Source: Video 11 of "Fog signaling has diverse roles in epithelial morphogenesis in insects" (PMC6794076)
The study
The authors examine what the Fog signaling pathway does in early embryos of the beetle Tribolium castaneum, using gene knockdown and live imaging. Part of the work concerns the serosa, an extraembryonic cell layer that borders the germ rudiment (the cells that form the embryo proper and the amnion).

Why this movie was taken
It is part of the description of normal serosa cell behaviour, made before testing Fog. The embryo is wildtype, injected with mRNA for GAP43-YFP, which marks cell membranes (green). Single panel: confocal maximum intensity projection of one egg hemisphere, ventrolateral side, anterior left, ventral down. Dots mark tracked serosa cells at or near the serosa/germ rudiment boundary, coloured by starting row: pink closest to the boundary, blue the other row. Roughly half (at the anterior) are tracked from the start; the rest are added from 135 min, when they became visible. The printed clock runs from 0 to 260 min, probably about 5 min per frame; no scale bar.

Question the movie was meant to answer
How do serosa cells at and near the boundary behave over time, relative to their neighbours and to the boundary, and does this differ between regions?

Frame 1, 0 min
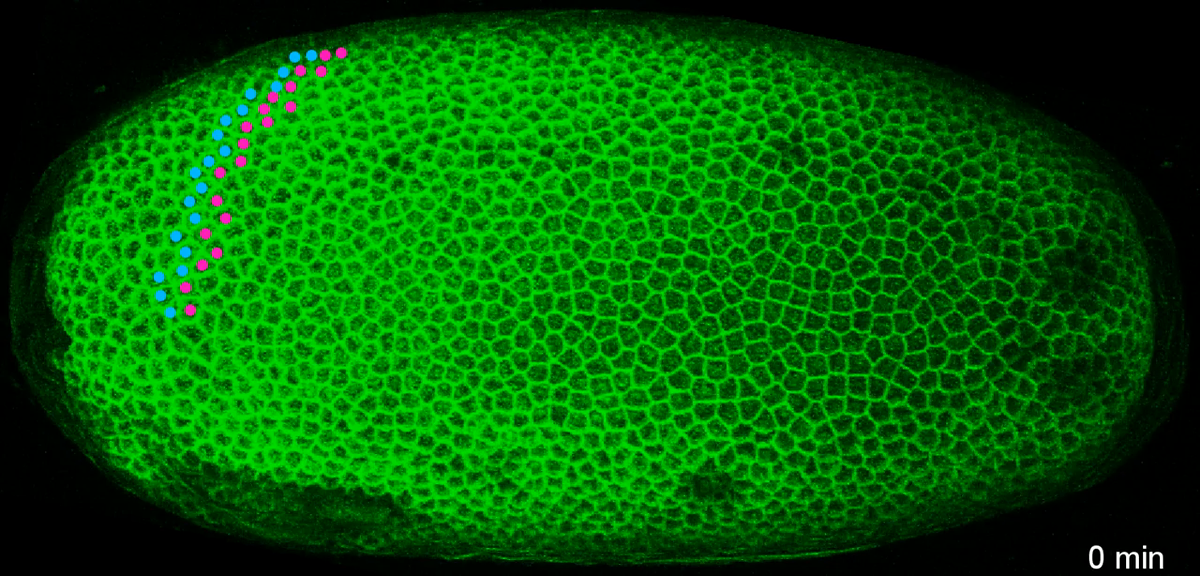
The egg surface is still a nearly uniform blastoderm: one epithelial sheet over the yolk, whose cells are already headed for different fates. In *Tribolium*, the anterior-dorsal cells become serosa, and the more posterior and ventral cells form the germ rudiment (embryo and amnion). From other work, serosa cells express zen1, stop dividing, become polyploid and thin from cuboidal to squamous, spreading over the embryo as the germ rudiment condenses and folds inward. Fog, a secreted ligand, promotes actomyosin-driven apical constriction through G-protein and Rho signaling. This wildtype embryo provides the normal serosa behaviour against which its role can be judged.

GAP43-YFP outlines small, tightly packed polygonal cells from pole to pole, with no obvious fold, furrow or step in cell size at the future boundary. The tracked cells, presumably identified from later behaviour, form an oblique band reaching farther posterior dorsally, as expected for this boundary. The rows nearest it and one step anterior lie side by side, cells much like their neighbours. The stronger anterior label probably reflects uneven mRNA distribution rather than fate.

The test is whether these rows stay adjacent or exchange neighbours as the serosa expands, and whether cells tracked later, elsewhere along the boundary, behave likewise.

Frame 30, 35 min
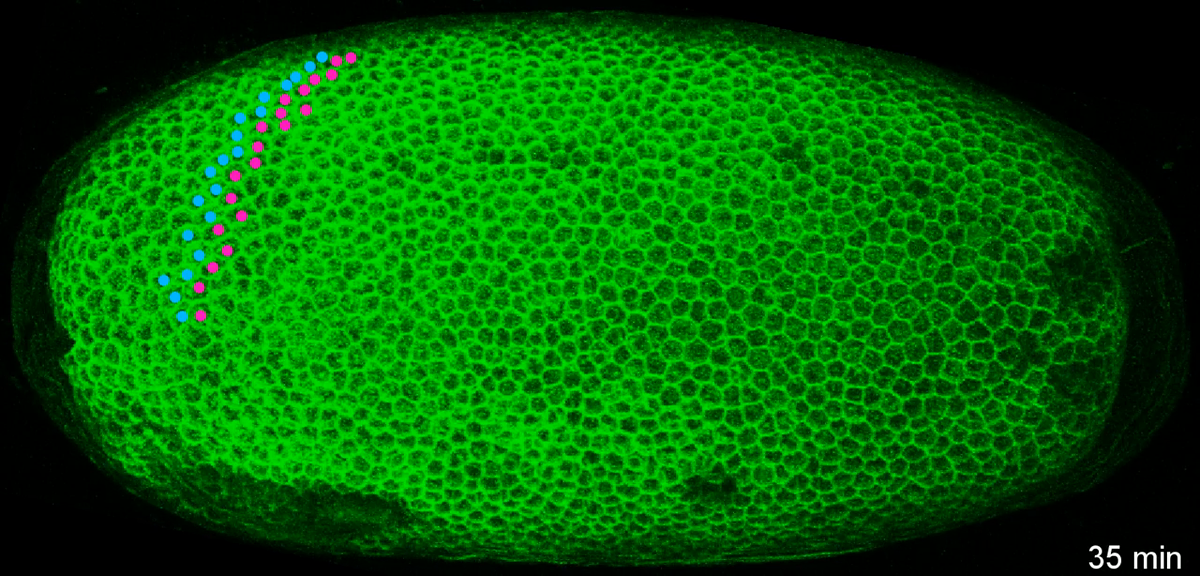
The egg is still an undivided blastoderm, and over these 35 minutes it mainly pulls away from its shell at the posterior pole. The tissue edge there recedes steadily, by about one cell diameter, and flattens, leaving a space beneath the faintly visible envelope. The sheet stays continuous, with no pit or fold. Contraction of the blastoderm or its underlying yolk probably drives this; membrane label alone cannot show whether myosin or Fog is involved.

Cell outlines become rounder across much of the sheet, perhaps because the apical surfaces dome as the cells finish shaping their epithelium. I see no mitotic wave.

The tracked presumptive serosa cells drift posteriorly by roughly half a cell diameter, nearly as a block. Both rows keep their order and close spacing, and none is conspicuously larger than its neighbours. Serosal flattening and spreading are therefore not yet visible, and this small shift looks like passive movement with the sheet rather than neighbour exchange.

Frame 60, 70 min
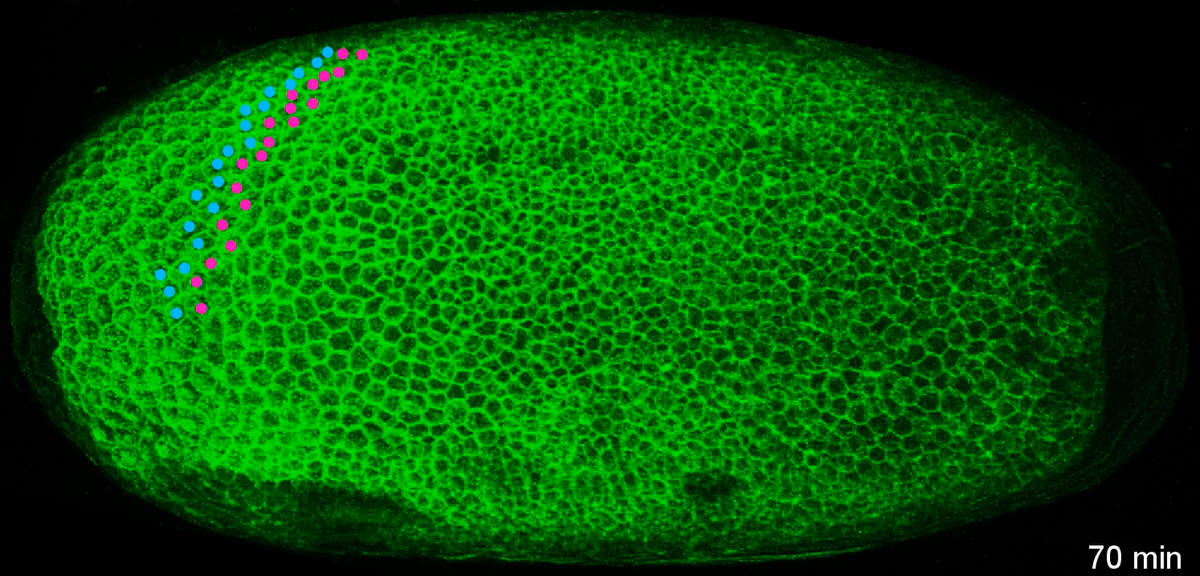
The germ rudiment appears to be going through a round of division that the presumptive serosa skips, so the two fates begin to be told apart by cell size; in other *Tribolium* embryos, a germ rudiment-specific mitosis marks this stage (PMC11274815). In the middle of the egg, regular, rounded outlines break up into smaller, irregular, more numerous cells. The change starts there by about 45-50 min and sweeps toward the posterior, where some large cells remain at 70 min. Mitosis fits better than apical constriction because packing increases across a broad area without the sheet folding inward, though nuclei are unlabelled. The rounding I earlier attributed to doming may partly have been preparation for mitosis.

The tracked cells and their anterior neighbours stay comparatively large, as expected if serosa cells have left the mitotic cycle. But so does a band several cells wide just behind them, broadest ventrally, so the size step does not yet follow the tracked row, and large size here could also mean not yet divided. Both rows keep their order, with the dorsal end drifting slightly posteriorly and the ventral end nearly fixed. Marked serosal spreading has not begun.

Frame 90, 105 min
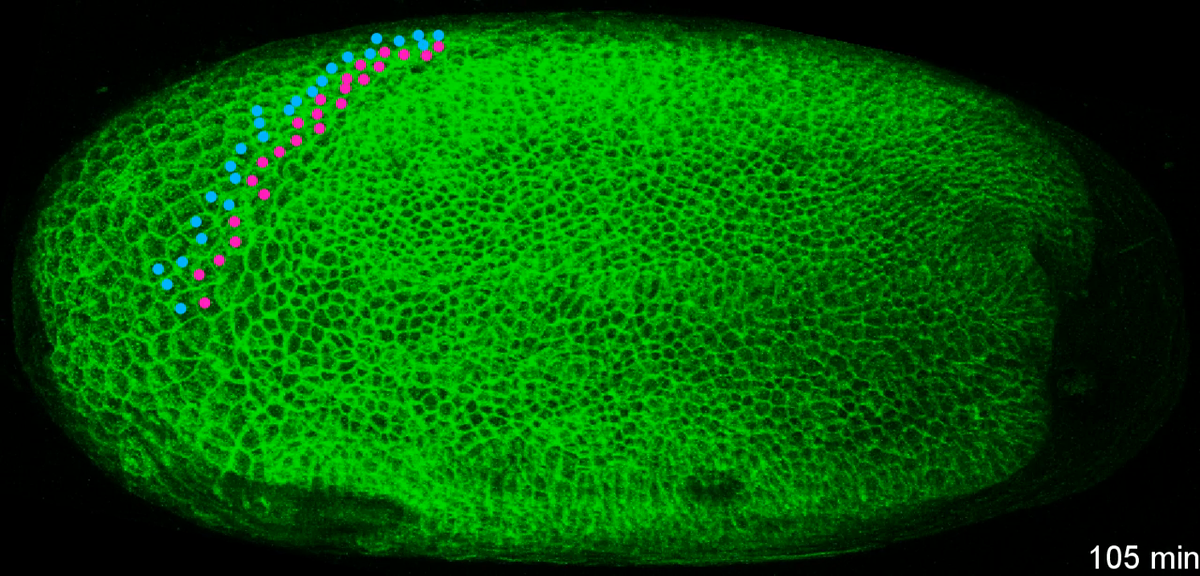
The germ rudiment finishes its division round in both directions, toward the posterior pole and toward the serosa, while it condenses and the serosa begins to flatten and spread. The last large cells near the posterior pole become small by about 80-85 min. The broad band of large cells behind the tracked row then breaks up as well, with small cells replacing large ones progressively closer to the boundary between about 80 and 105 min, latest next to its anterior-ventral part. Those cells therefore behave as germ rudiment. Germ rudiment cells also pack more tightly, especially dorsolaterally, where outlines crowd together; they are probably growing taller and narrower. Anterior serosa cells broaden, sharpening the size step. Dorsally it follows the tracked row, while ventrally a narrow strip of moderately large cells still lies behind it.

Boundary movement is regional. The ventral end of the tracked rows stays almost still, while the dorsal part shifts posteriorly and ventrally, bringing more tracked cells into view, mostly after 95 min. The two rows stay side by side, with no obvious neighbour exchange.

At the posterior pole, the edge becomes uneven from about 80 min and is notched by 105 min, with elongated cells converging on it. This is probably the start of posterior infolding, though any role for Fog-driven constriction is untested here.

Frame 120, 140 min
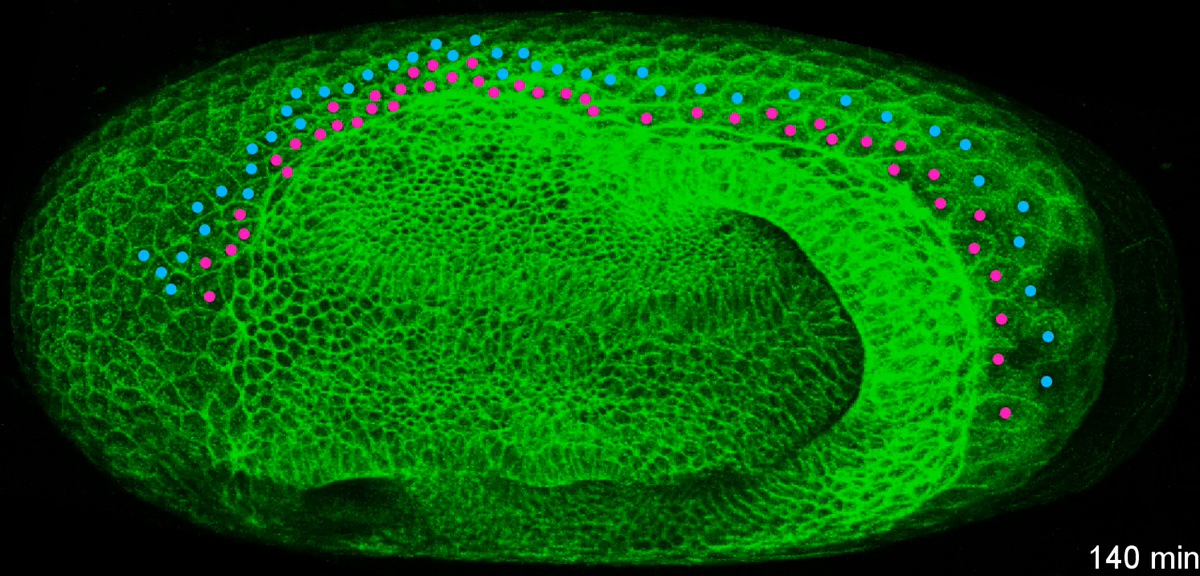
The posterior infolding has become a true amniotic fold, and the serosa is now being drawn over the dorsal side and around the posterior pole. The notch deepens until about 120 min. Dorsal tissue then wraps behind it, and by 140 min a dense crescent overlaps the germ rudiment and is advancing anteriorly. It lies where prospective amnion was long placed, but in other *Tribolium* embryos most cells of this territory later join the embryo and only a small group makes amnion (PMC6047830). The movement speeds up after about 125 min. Elongated, crowded cells at the fold fit a bending, condensing epithelium, though its force source is unseen.

The boundary's behaviour differs by region. Its anterior-ventral end hardly moves, and the divided cells behind it remain larger than elsewhere in the germ rudiment. The dorsal and posterior parts sweep into view, their tracked serosa cells wider-spaced and presumably flatter than the anterior-lateral ones. The row nearest the boundary mostly keeps its place, although dorsally the rows are staggered, so limited rearrangement is possible. At the posterior, a smooth, bright rim separates serosa from crescent. Actomyosin accumulates at this boundary in other embryos (PMC7645651), but crowded membranes could look the same.

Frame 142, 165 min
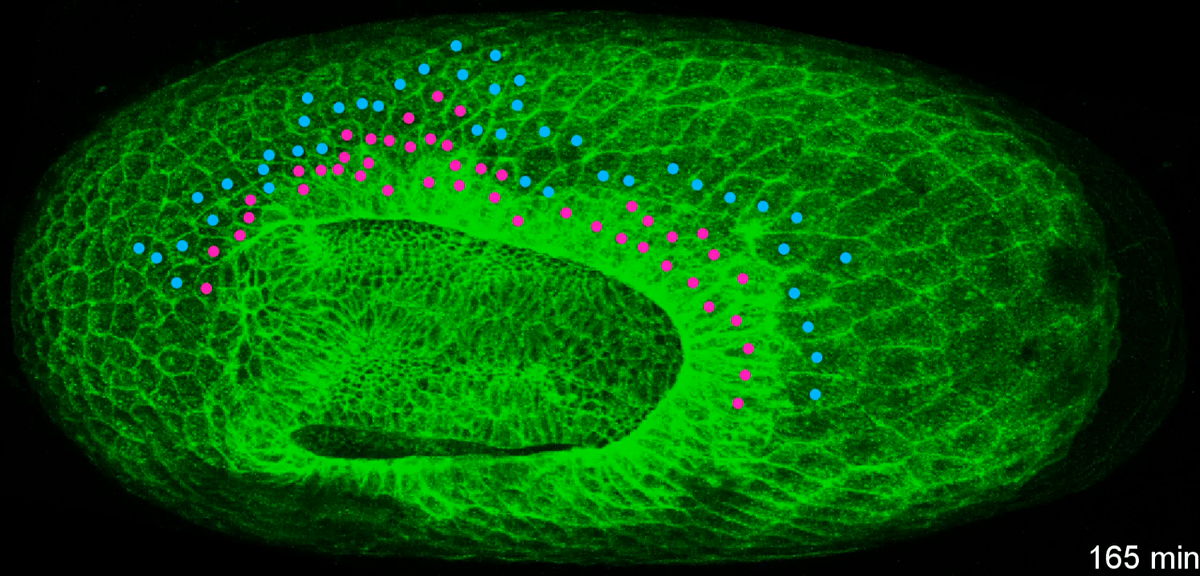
The amniotic fold has extended along both flanks, and the serosa now surrounds a shrinking serosal window over the germ rudiment. Until about 150 min the posterior tracked cells advance faster than the fold's edge, narrowing the dense crescent between them as tissue, probably dorsal germ rudiment with some prospective amnion, rolls around the edge and inside. Afterwards they advance with the edge, which speeds up. Lateral and ventral folds join the posterior one, while the anterior boundary barely moves, so closure is strongly asymmetric.

Inside the window, the germ rudiment forms a lengthwise strip of small, crowded apices by about 160-165 min, with anterior cells stretched toward a focus at its front. This is probably prospective mesoderm constricting along the ventral midline, although no section shows it sinking.

Posterior serosa cells become very broad and flat, but those nearest the window crowd together and stretch toward it, suggesting tension there.

The rows no longer hold everywhere. By 165 min about a third of tracked first-row cells have another first-row cell between them and the window. Most are dorsolateral, several deep and some well away from it; posterolaterally the row is compressed to two deep but still ahead of the second row. Cells leaving the boundary for neighbour positions would let it shorten. Anteriorly the order persists.

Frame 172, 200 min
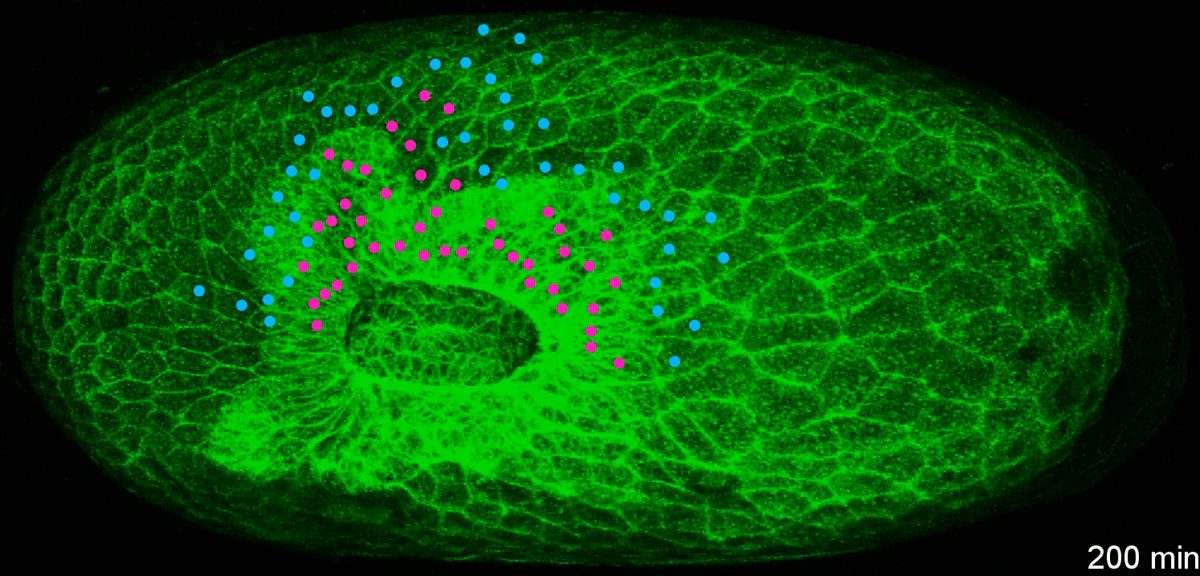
The serosa is rapidly closing its window over the germ rudiment, which shrinks from an elongated opening to a small oval. Until about 185 min most of the advance comes from the posterior, dorsal and ventral folds. The anterior rim then starts moving posteriorly while the posterior slows, so closure becomes two-sided. Anterior tracked cells, nearly static until now, are pulled along quickly over about 10 min, between 185 and 195 min, slightly earlier dorsally, and then slow by 200 min. Those nearest the rim move farthest. They also gain on the rim, so the strip of larger germ rudiment cells between them and it narrows. That tissue probably rolls under, as the crescent did posteriorly, forming a late anterior fold over the head.

Serosa cells keep leaving the boundary. Dorsolaterally, some first-row cells hardly move as the rim recedes, ending far behind it among second-row cells, whereas other first-row cells stay foremost. This supports boundary shortening by neighbour exchange.

Cells around the window remain crowded and radially stretched, while posterior serosa cells become broad polygons. Contraction around the rim could produce this; an actomyosin cable lines it in other *Tribolium* embryos (PMC7645651), but myosin is not labelled here. The bright anterior lobes are probably embryonic head lobes now beneath serosa, since the projection merges layers.

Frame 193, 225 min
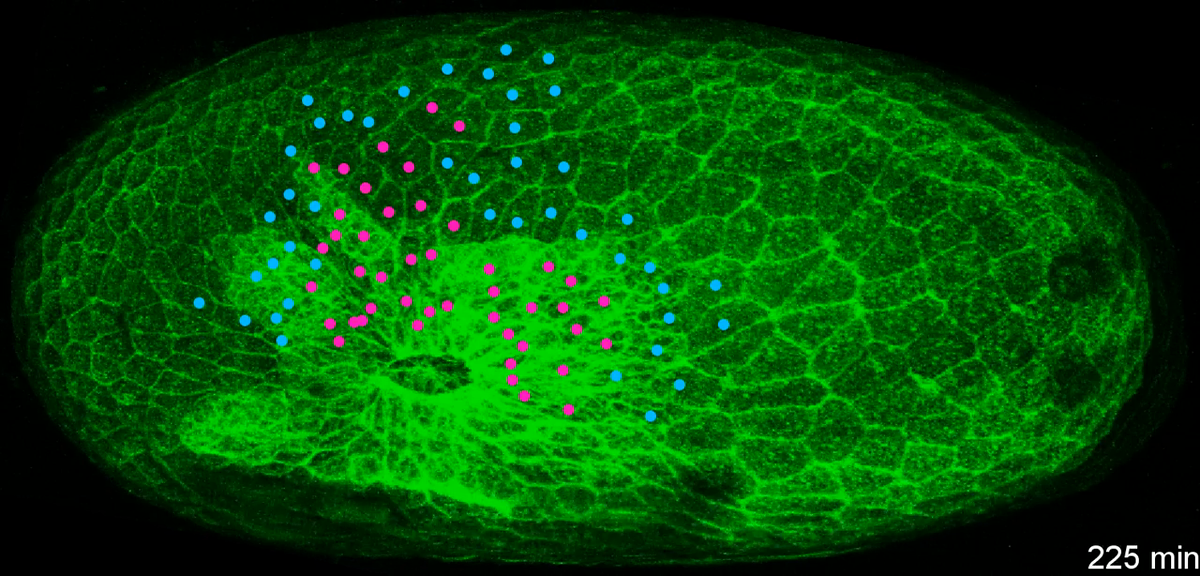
The serosal window is closing concentrically now, down to a small oval with roughly a sixth of its earlier area. Its length and width fall at a nearly constant pace, with no final acceleration. The dorsal and posterior rims do most of the travelling, the anterior rim advances less, and the ventral rim hardly moves, so the window ends up ventral.

As the rim shortens, more serosa cells must leave it. Tracked first-row cells that bordered a broad opening now lie several deep, posteriorly as well as dorsolaterally, while only some keep pace with the rim. Cells farther back barely advance. This fits continued neighbour exchange, although individual junction changes are hard to resolve.

Cells beside the window remain stretched toward it, probably under rim tension, like a purse string. Dorsolaterally, streaked outlines become broader polygons, suggesting that cells leaving the rim region relax and flatten. The dense tissue beneath retracts ventrally from them, probably because the germ rudiment is still condensing or moving as a whole.

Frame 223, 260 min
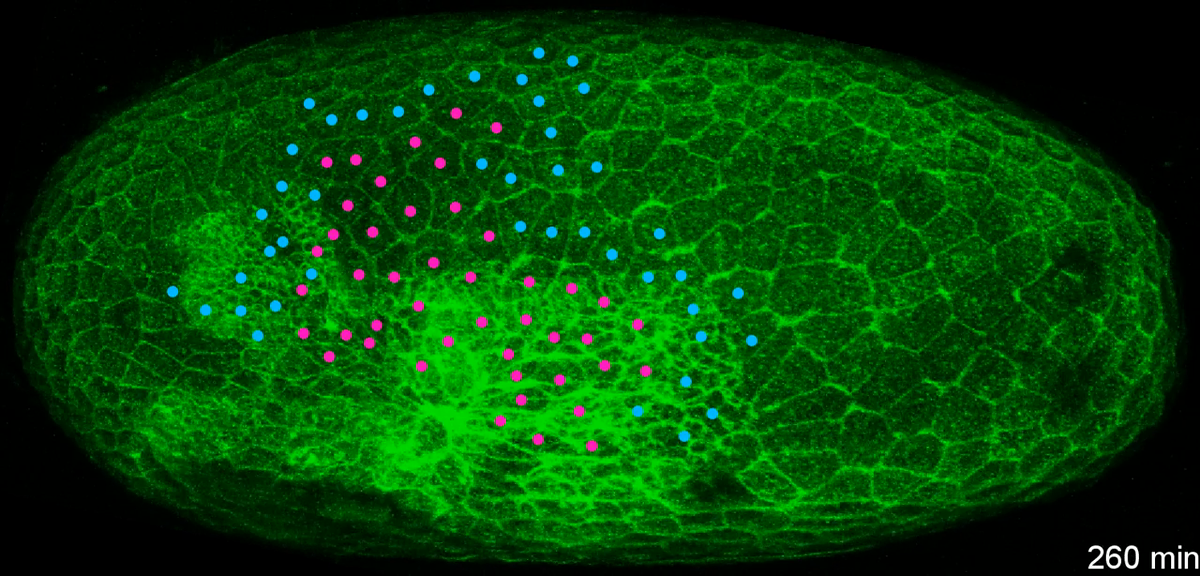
The serosa seals its window over the germ rudiment, completing an apparently continuous outer cover. The oval opening shrinks steadily to a pinpoint by about 245 min, with no visible opening by 250 min. Its site drifts ventrally as it closes, leaving serosa cells converging on a point. In other *Tribolium* embryos about 75 leading cells are reduced to only 5-6 at the end, rather than all meeting in one large rosette (PMC7645651); single cells cannot be counted at the point here. The pattern fits purse-string closure, but force and final membrane fusion are not shown.

Near the rim, first-row cells that were tightly clustered spread apart as closure finishes. Anterior ones shift back anteriorly, posterior ones posteriorly, and their outlines become broader and easier to resolve. Tension toward the window is probably relaxing while the cells flatten, although movement of the tissue below could contribute. The presumed head lobes beneath also shift anteriorly and grow fainter.

No tracked first-row cell ends at the closure point itself; many lie far away, dorsolaterally and posteriorly. Boundary neighbours thus had different fates: some followed the rim far, others left it early, consistent with rim shortening through neighbour exchange rather than uniform cell narrowing.

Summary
A single blastoderm sheet divides labour between two fates: the germ rudiment divides, condenses and folds inward, while the serosa flattens and encloses it. The sheet is nearly uniform at 0 min. Germ rudiment cells become smaller and more numerous, probably by mitosis, from 45-50 min in mid-egg, then toward the posterior pole and lastly (about 80-105 min) up to the anterior boundary, while presumptive serosa cells stay large. From about 80-105 min, the posterior germ rudiment begins folding and serosa cells broaden. By 140 min, the amniotic fold is advancing anteriorly and the serosa is sweeping over the dorsal side and posterior pole. Lateral folds join it by 165 min, leaving a serosal window in which a midline strip, probably prospective mesoderm, is constricting. The anterior rim, almost static until then, moves from 185 min. The window is a small oval by 200 min and a ventral pinpoint by 245 min, with no visible opening from 250 min. Stretched cells around the shrinking opening fit purse-string tension, and an actomyosin cable is known there from other work (PMC7645651), but myosin is unlabelled. As it seals, nearby serosa cells spread and appear to relax.

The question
The movie partly answers the question. The two rows stay side by side from 0 to about 140 min, moving with the sheet. First-row cells then begin losing contact with the boundary: about a third lie behind another first-row cell by 165 min and about half by 200 min. Some follow the rim, while others stay behind among second-row cells. Regions differ: dorsolateral cells leave from about 140-150 min and widely, posterior cells travel far and stack mainly near the rim, and anterior cells hold their order longest and move late. Neighbour exchange during boundary shortening is therefore well supported, and matches cells leaving the rim in other *Tribolium* embryos (PMC7645651). Individual junction exchanges are hard to resolve in the projection, dorsal and posterior cells lack early tracks, and most of the ventral boundary is untracked.

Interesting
1. The anterior boundary barely moves for about 180-185 min, then its tracked cells shift mostly within 10 min (185-195 min). Local adhesion to the eggshell could hold it; other *Tribolium* work implicates integrin in anterior-ventral attachment. The timing is clear, the cause uncertain. Imaging tissue-envelope contact and knocking down the integrin *inflated* could test it.

2. Untracked cells behind the anterior-ventral row divide last (about 80-105 min), stay larger than other germ rudiment cells, and seem to roll under the rim at 185-195 min. They are therefore more likely head or prospective amnion cells than late-joining serosa. I am fairly sure of the positions and shrinkage, unsure of fate. Photoconverting them and checking a serosa marker such as *zen1* would tell, and would also show which untracked cells form the final rim.

3. Posterior serosa cells end with roughly twice the apparent area of anterior ones or more (200-260 min). They may be stretched more by their longer journey, or differ in growth or ploidy. The size difference is clear, apart from curvature effects near the egg's edges. Measuring nuclear DNA content, cell volume and recoil after laser cuts in both regions would separate these.

